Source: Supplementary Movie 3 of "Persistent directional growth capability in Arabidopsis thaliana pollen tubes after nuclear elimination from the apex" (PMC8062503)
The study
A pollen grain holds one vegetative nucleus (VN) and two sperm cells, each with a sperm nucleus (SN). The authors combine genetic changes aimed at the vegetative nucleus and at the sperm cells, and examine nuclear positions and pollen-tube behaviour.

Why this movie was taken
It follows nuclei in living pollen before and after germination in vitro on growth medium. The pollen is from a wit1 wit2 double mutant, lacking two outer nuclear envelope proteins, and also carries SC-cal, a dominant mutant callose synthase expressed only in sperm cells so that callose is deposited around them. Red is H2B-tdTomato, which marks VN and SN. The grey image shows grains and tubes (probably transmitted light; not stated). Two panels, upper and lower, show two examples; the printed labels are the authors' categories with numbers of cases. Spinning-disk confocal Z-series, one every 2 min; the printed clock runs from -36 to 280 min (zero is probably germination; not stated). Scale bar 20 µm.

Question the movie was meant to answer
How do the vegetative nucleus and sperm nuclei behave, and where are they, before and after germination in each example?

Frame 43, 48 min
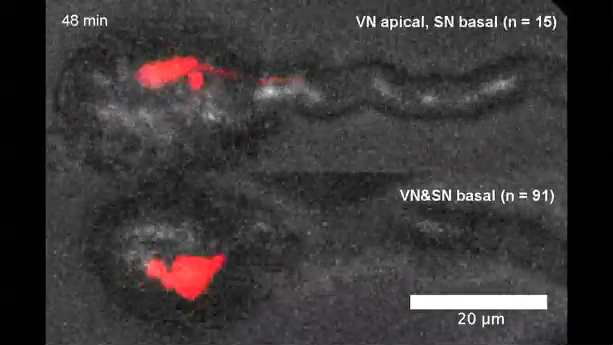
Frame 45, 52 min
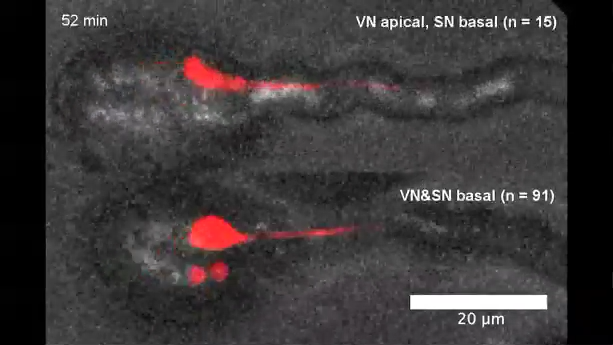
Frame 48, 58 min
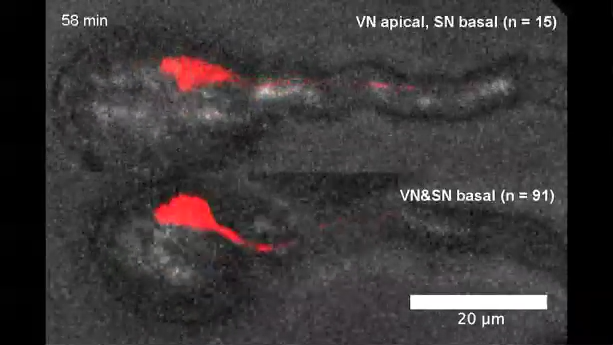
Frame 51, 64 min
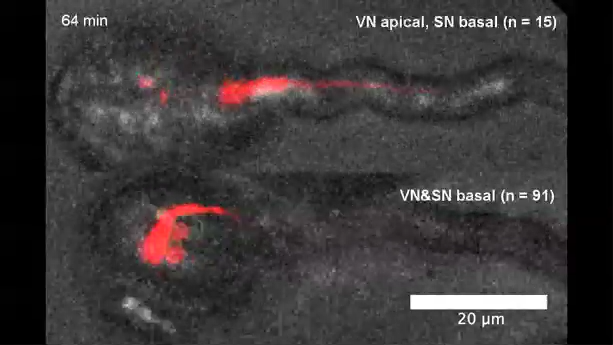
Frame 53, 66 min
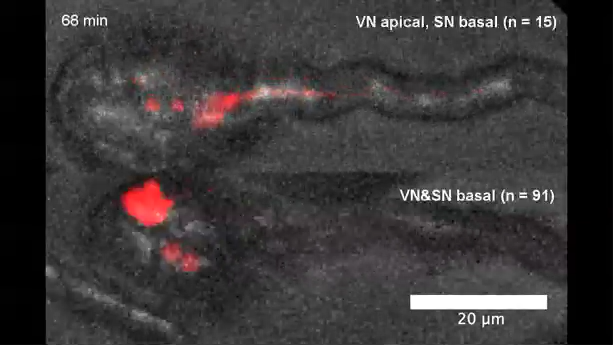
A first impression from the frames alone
Vegetative nucleus enters the tube front-first as a long, refillable chromatin thread in a wit1 wit2 background. Seen: an H2B-tdTomato thread passes the neck by 44 min while the nuclear body stays in the grain. It thins almost to nothing at 48, 58 and 68 min, refills at 52, 64 and 70 min, and the body clears the neck only at 74-76 min. From 50 to 52 min the front advances at about 7 µm/min, against about 2 µm/min for the earlier tip. Established: WIT1/WIT2 belong to nuclear-envelope complexes that help move this nucleus. Inference: a WIT-independent grip or streaming drag acts mainly on a small front region and renews after slipping. Thread entry, rather than entry of a whole nucleus, could be how a poorly coupled nucleus passes a narrow neck.

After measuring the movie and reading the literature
Mutant pollen nucleus enters tube thin end first
In both filmed pollen grains lacking two nuclear-envelope proteins, the large nucleus pushed a thread about 1 µm wide into the pollen tube; in one grain the rest followed after about half an hour, and in the other the thread slid back out and the nucleus stayed behind.

The comparison this claim most needs, wild-type and single-mutant nuclei passing the grain neck, cannot be made: the other three movies show nuclei already in tubes or staying basal. Everything below concerns two grains.

Before fertilisation the pollen vegetative nucleus must pass from a roomy grain into a narrow tube. This pollen lacks WIT1 and WIT2, which help move that nucleus, and its sperm cells are coated with callose. The first reader saw the upper nucleus enter as a thin thread that emptied and refilled.

The thread is real. Red first passes the neck at 44 min as a strand about 1-1.5 µm wide, and the nuclear body clears the neck between 74 and 76 min. A clear reversal was missed: part of the body enters at 64-66 min and is back by 68 min.

Two details do not hold. The video leaves old colour behind: faint red stays in the empty tube after the nucleus has gone and is cleared at what looks like a refresh frame. At 46-50 min the strand lies on the 44-min one and adds little brightness, and the brightness test near the upper neck is mostly inconclusive. Refilling therefore cannot be told from withdrawal and re-entry. The 7 µm/min speed starts from one of those frames.

The lower grain, classed as keeping all its nuclei, makes the firmer case. Its nucleus sent a thread 13-17 µm beyond the grain edge at 52-58 min, well supported by brightness, and had almost wholly withdrawn by 60-64 min. No further attempt is seen. So 2 of 2 grains began a thin-front entry; 1 completed it and 1 withdrew. Sperm nuclei led in neither.

The mechanism is untested. A pull without WIT, drag by streaming, or the usual sliding of a lobed nucleus all fit. Against an effective independent pull, 97% of tubes lacking both sperm and WIT keep the nucleus basal (n = 65). WIT-positive nuclei are also stretched in tubes.

The source paper uses this movie to show moving sperm nuclei and calls basal nuclei immotile; its text, Figs 3 and 5, and Supplementary Fig. 4 do not show the thread or the retreat. The nearest paper opened, a review, already says the nucleus changes shape, enters and elongates; another reports rounder wit12 nuclei in tubes. What is left as new is the retreat, in one grain, of a nucleus scored as staying. Key original papers were not opened. I call it a new case of a known kind.

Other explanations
1. Ordinary entry of an irregular, lobed nucleus, as in wild type (about 50%; can coexist with the above). FOR: a review says this nucleus changes shape in the grain, becomes elongated in the tube, and its irregular shape is expected to help it slide in; spindle nuclei in movies 1 and 2. AGAINST: no wild-type neck passage to compare.
2. Passive advection of a lobe by cytoplasmic streaming (about 30%). FOR: stop-start advance and return. AGAINST: nothing decisive; streaming not measured.
3. Motor-driven pull through another link (about 25%). FOR: actomyosin and kinesin both affect vegetative-nucleus motion in wild-type pollen tubes. AGAINST: 97% basal without sperm and WIT; not tested here.
4. Codec artefact for the whole thread (under 5%). FOR: ghosts are shown. AGAINST: lower thread z = 7-14, upper distal z = 5-6, thread present at refresh frame 49.
5. Codec or focus effect for the thinning and refilling at 46-50 min (about 50%). FOR: static outline, low brightness. AGAINST: the separate fall at 68 min goes with visible return of the body.
6. Chromatin torn from the nucleus (about 5%). FOR: gaps in the faint distal thread. AGAINST: lower thread retracts; gaps fit compression.
7. For the lower withdrawal, a callose plug closing the base (about 10%). FOR: about 40% of such tubes have a first plug by 1 h (Supplementary Fig. 4i). AGAINST: no callose stain here, and the plugs shown lie further along the tube.

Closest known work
Nearest: PMC8222917 (opened; review citing Zhou and Meier 2014, Goto et al. 2020, Moser et al. 2020): the nucleus changes shape in the grain, enters and elongates; irregular shape is expected to help it slide in; wit1 wit2 nuclei are rounder. Left as new: in two wit1 wit2 grains with callose-coated sperm, a reversible thread-like entry, once withdrawn in full.
PMC8062503 (opened; source): same movie; end positions only.
PMC7529407 (opened, passages): wit12 nuclei in tubes shorter and rounder than thin, stretched wild type, suggested to reflect reduced force. Differs: briefly very thin here, at entry.
PMC9729840 (opened): bnb1 bnb2 wit1 wit2 tubes without sperm keep the nucleus basal in 97% (n = 65). Same end state; counts against an effective independent pull; no entry attempts described in the passages read.
PMC11211427 (opened, passages): wild-type entry timing (mean tube length 56.4 µm), forward and backward movement; shape change on microtubule loss. No such thread in the passages read.
PMC4765795 (opened, passages): SUN-WIP-WIT at the vegetative nuclear envelope; no entry thread there.
Zhou and Meier 2014 and Goto et al. 2020 were not opened (Goto did not come up in a directed search); their entry movies could show the same thing.

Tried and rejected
Column ridge brightness score: found the whole nucleus (4-8 SD at its best positions, 76-80 min) but not thin threads, as moving grain texture dominates; replaced by a mask-matched test, still weak at the upper neck. A first colour-map crop missed the tube, redone. Automatic nuclear length in movies 1 and 2 picked up the scale bar and merged objects; not used. Scan of all frames for further threads in the lower grain found none outside frames 45-48, so repeated attempts there are not supported. Whole-movie artefact rejected; thinning at 46-50 min not rejected as artefact. The 7 µm/min figure is not kept. My first wording that the lower nucleus became compact at once was wrong: it stayed irregular to 66 min.

